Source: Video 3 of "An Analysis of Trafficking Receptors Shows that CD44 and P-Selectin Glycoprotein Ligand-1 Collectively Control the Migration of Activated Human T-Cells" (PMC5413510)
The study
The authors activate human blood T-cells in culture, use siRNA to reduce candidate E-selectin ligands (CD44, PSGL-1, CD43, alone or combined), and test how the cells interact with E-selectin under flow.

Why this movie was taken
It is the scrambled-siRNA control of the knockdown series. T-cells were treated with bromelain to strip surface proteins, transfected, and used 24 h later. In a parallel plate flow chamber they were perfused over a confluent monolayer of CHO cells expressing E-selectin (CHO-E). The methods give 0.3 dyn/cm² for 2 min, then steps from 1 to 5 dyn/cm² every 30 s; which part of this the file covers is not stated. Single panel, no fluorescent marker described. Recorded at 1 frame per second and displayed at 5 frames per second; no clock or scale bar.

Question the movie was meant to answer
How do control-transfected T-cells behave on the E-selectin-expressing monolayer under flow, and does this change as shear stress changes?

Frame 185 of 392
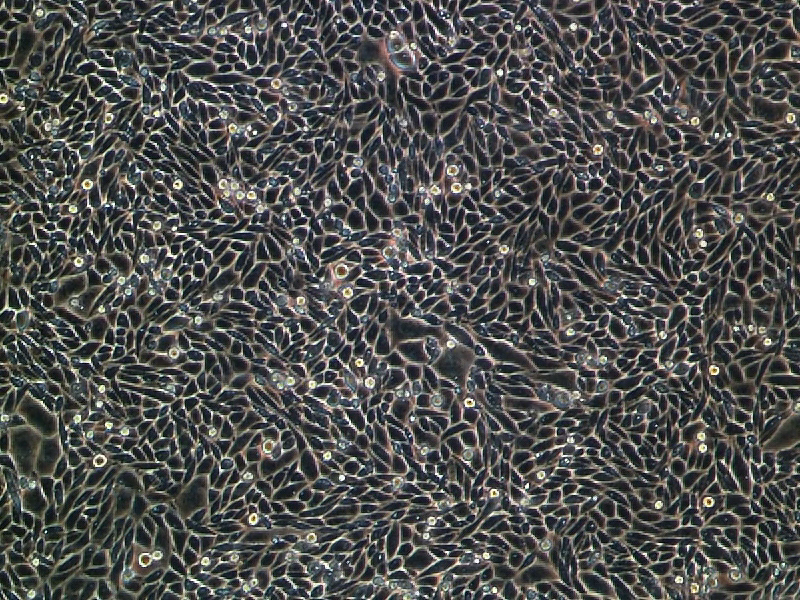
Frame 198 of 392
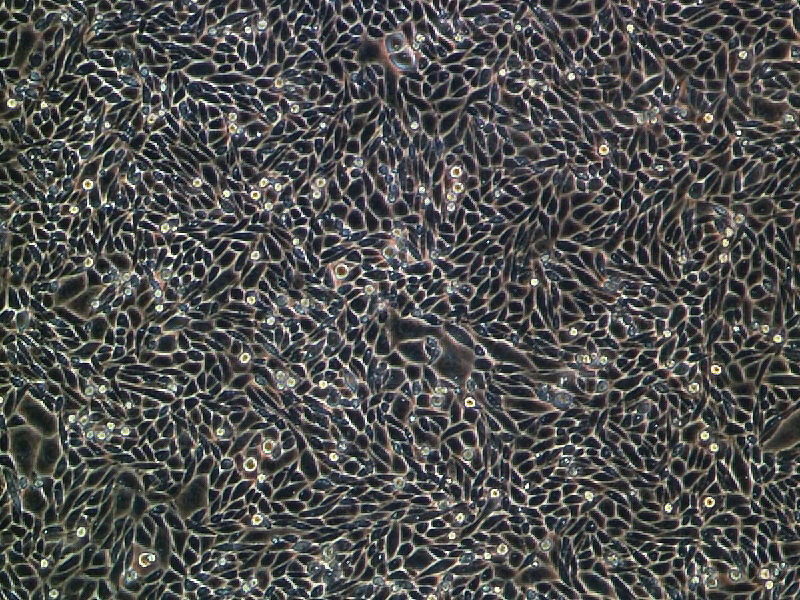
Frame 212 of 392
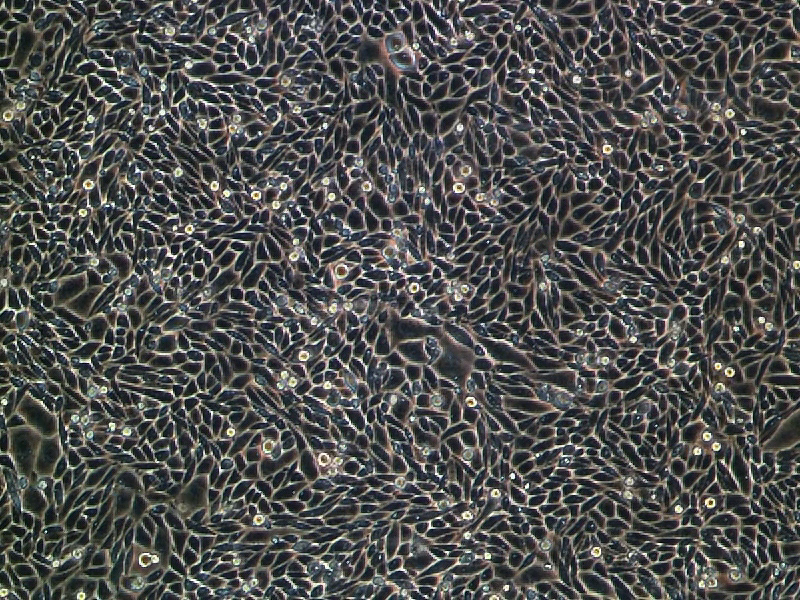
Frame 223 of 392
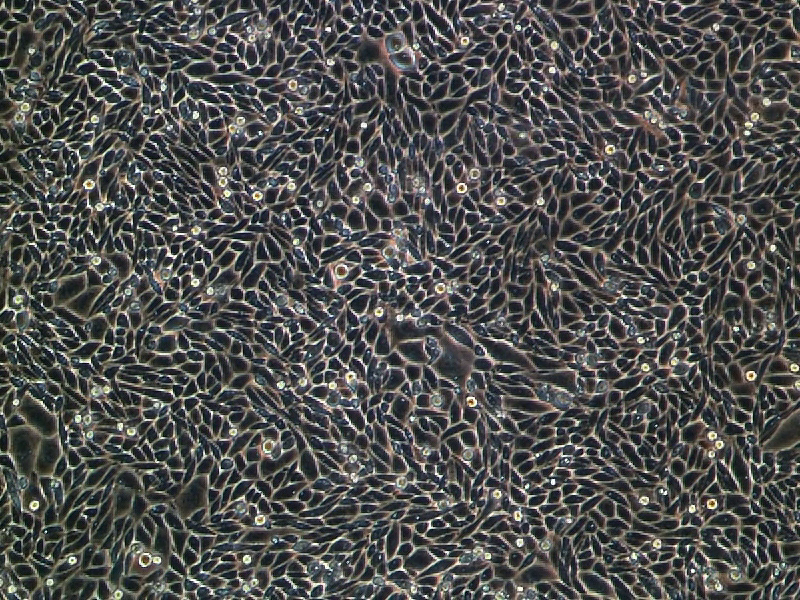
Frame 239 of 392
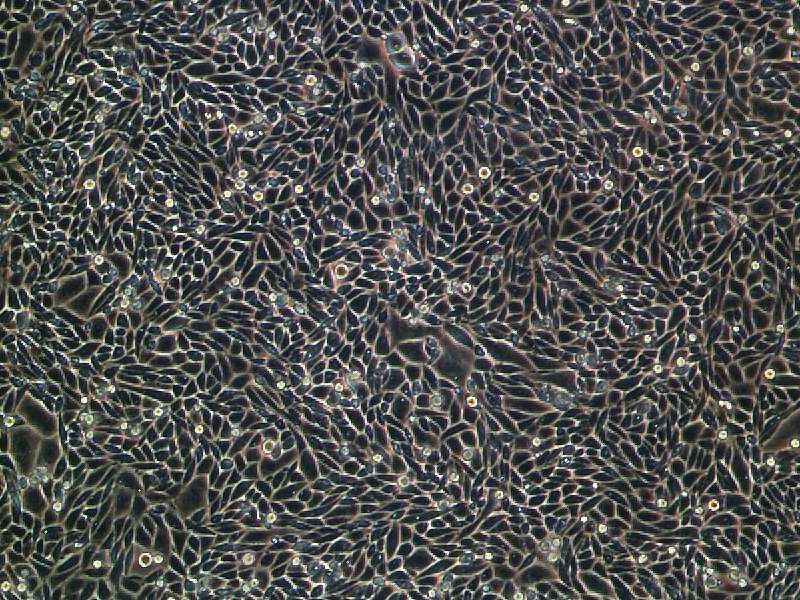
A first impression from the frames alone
Rolling T-cells quicken at each shear rise, then regain grip while the load stays high. Seen: each step gives a population-wide lurch, and after most of them the same tracked cells slow, losing roughly a tenth to almost half of their speed in the next 20 s. One runner falls to less than half of its peak pace between 329-339 and 358. Because the same cells slow, selective loss of fast cells cannot fully explain it. Known: selectin-bound leukocytes can partly stabilise rolling under higher shear through more bonds and membrane tethers. Inference: there is a seconds-long strengthening process here (bond recruitment, flattening of the contact, tethers, or rolling onto better patches). The background describes shear steps but no such relaxation.

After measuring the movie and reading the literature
Rolling T-cells jump then settle as flow rises
Each time the flow is turned up, T-cells rolling on E-selectin lurch forward and, after the sharper steps, settle within a few seconds, but the movie cannot say whether this is stretching of their attachments or a brief overshoot of the flow, and the slower 20-second "regaining of grip" is not clearly more than the slowing seen with no step.

The decisive test, a reading of flow in the first seconds after each step, is missing, and what the movies offer in its place partly goes against the elastic reading. So I report a real movement whose cause is open.

When flow over selectin-bound cells rises, a cell may be stretched forward on its attachments, or roll faster and then recruit bonds. The lurch itself is firm: in 33 of 35 movie-steps more cells speed up than in any no-step window, and the same cells gain 0.73 px/s in 2 s against -0.05 with no step. It is present in the control and in four knockdown movies (CD44, PSGL-1, double, triple); the CD43 movie could not be measured.

After steps 3-7, speed settles with a time constant near 2 s and is then flat. Elastic stretch is one reading. In the four measured movies that show the flow stop, about 103 of 133 cells move back upstream within a second, medians 0.93-1.38 px, while the monolayer moves 0.09 px. But backflow could do this, and the early displacement beats the same movie's sham in only 21 of 35 movie-steps. Short flow overshoot is the other reading: streaks of unbound cells shorten slightly from 0-3 s to 3-6 s in 10 of 10 movie-steps at steps 3 and 4, though at a longer lag in only 6 of 10. I put stretch at 0.45 and overshoot at 0.35.

The 20-s slowing that the reader stressed is weaker. Matched main-movie cells slow by 17-31% at six of seven steps, but one interval excludes zero, and windows with no step give the same ratio, 0.75 against 0.79. Main-movie cells already tracked for 25 s show none (1.02), yet the other four movies do (0.82 [0.71, 0.94]), and the two sham sets disagree. Following the same cells does not remove survivorship, since cells that accelerate leave or are lost. A sustained fall in flow is not the reason: the streak index ends higher in 15 of 20 movie-steps. The best case for true strengthening is steps 1-2 (0.67 [0.55, 0.82]), which overlaps sham. The quoted runner is genuine but one cell of 29.

Figure 4 and the passages read count rolling cells and describe no transient. Tether elasticity and load-stabilised rolling are established. This is a new case of a known kind, of modest interest.

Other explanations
A. Flow overshoot. A sustained fall of flow is unlikely for steps 1-4: the streak index of unbound cells is higher at the end of the plateau than in its first 3 s in 15 of 20 movie-steps, equal in 2, lower in 3 (main at 239, 0.76 to 0.70; other5 steps 1 and 4); after step 2 it is higher in 5 of 5. But a SHORT overshoot is hinted: from 0-3 s to 3-6 s the index falls in 10 of 10 movie-steps at sharp steps 3-4 (by about 1-13%; main 0.76 to 0.66 and 0.78 to 0.69), against 5 of 10 at steps 1-2; at the longer lag it falls in only 6 of 10. No error bars; steps 5-7 have too few free cells. This is the time scale of the 2-s settling. 0.35 as its main cause.

B. Bond recruitment, tether multiplication or contact flattening over seconds (the reader's claim). For: steps 1-2, 0.67 [0.55, 0.82], 70% [64, 76] slower against 55% [48, 62] in one sham set; all steps 66% [62, 70]. Against: the mean ratio overlaps sham (0.75, 0.77) and the second sham has 64% [53, 75]; with cells tracked 25 s step 1 is 0.81 [0.53, 1.18]; steps 3-7 pooled 0.93 [0.83, 1.05]; step 4 rises (1.13). 0.22.

C. Survivorship and general slowing. For: sham ratio equals step ratio. Against: in the other four movies the slower fraction for long-tracked cells (72%) exceeds one sham set (51%), though not the second (70%); cannot make a synchronous lurch. 0.55 for the 20-s decline.

D. Stage or monolayer drift: smooth and corrected; rejected for the lurch.

E. Better patches: cannot be synchronous; could explain single runners; untested.

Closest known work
Nearest opened: PMC8230032 (passages), review of neutrophil tethers: viscoelastic microvilli and tethers lower bond force and stabilise rolling; cites the 'automatic braking system'. Same: mechanism class. Differs: neutrophils; no population step response in the passages read.
PMC8280113 (passages): KG1a cells on E-selectin, tether mean length 18 to 30 um from 1 to 8 dyn/cm2, CD44 and PSGL-1 on tethers. Same: E-selectin and load-dependent tethers. Differs: cell type; no seconds-scale relaxation in passages read.
PMC4928115 (not opened; abstract): tether breakage gives forward microjumps.
Chen and Springer 1999 (only a reference; not found): likely closest for the strengthening idea, unread.
Left as new: only the time course of the lurch and settling in human T-cells on CHO-E, with cause open.

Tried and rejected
My earlier statement that the flow index never falls within a plateau was too strong; the bins in a check show a drop after the first 3 s at sharp steps, and 3 of 20 end lower. Monolayer displacement as a force gauge per step: drift too large; only the stop is clear. CD43 movie: 3 tracks until mirrored, then 708, but its step grid stays unsure. Unmatched population means fall more at steps (1.42 to 1.12) than in sham (0.77 to 0.73), which favours a step effect but mixes arrivals and losses. Windows shifted by 15 s contain the next step and are no control. Sham windows exist only at 0.3 dyn/cm2, so sham at matched load is missing. Searches found nothing closer.

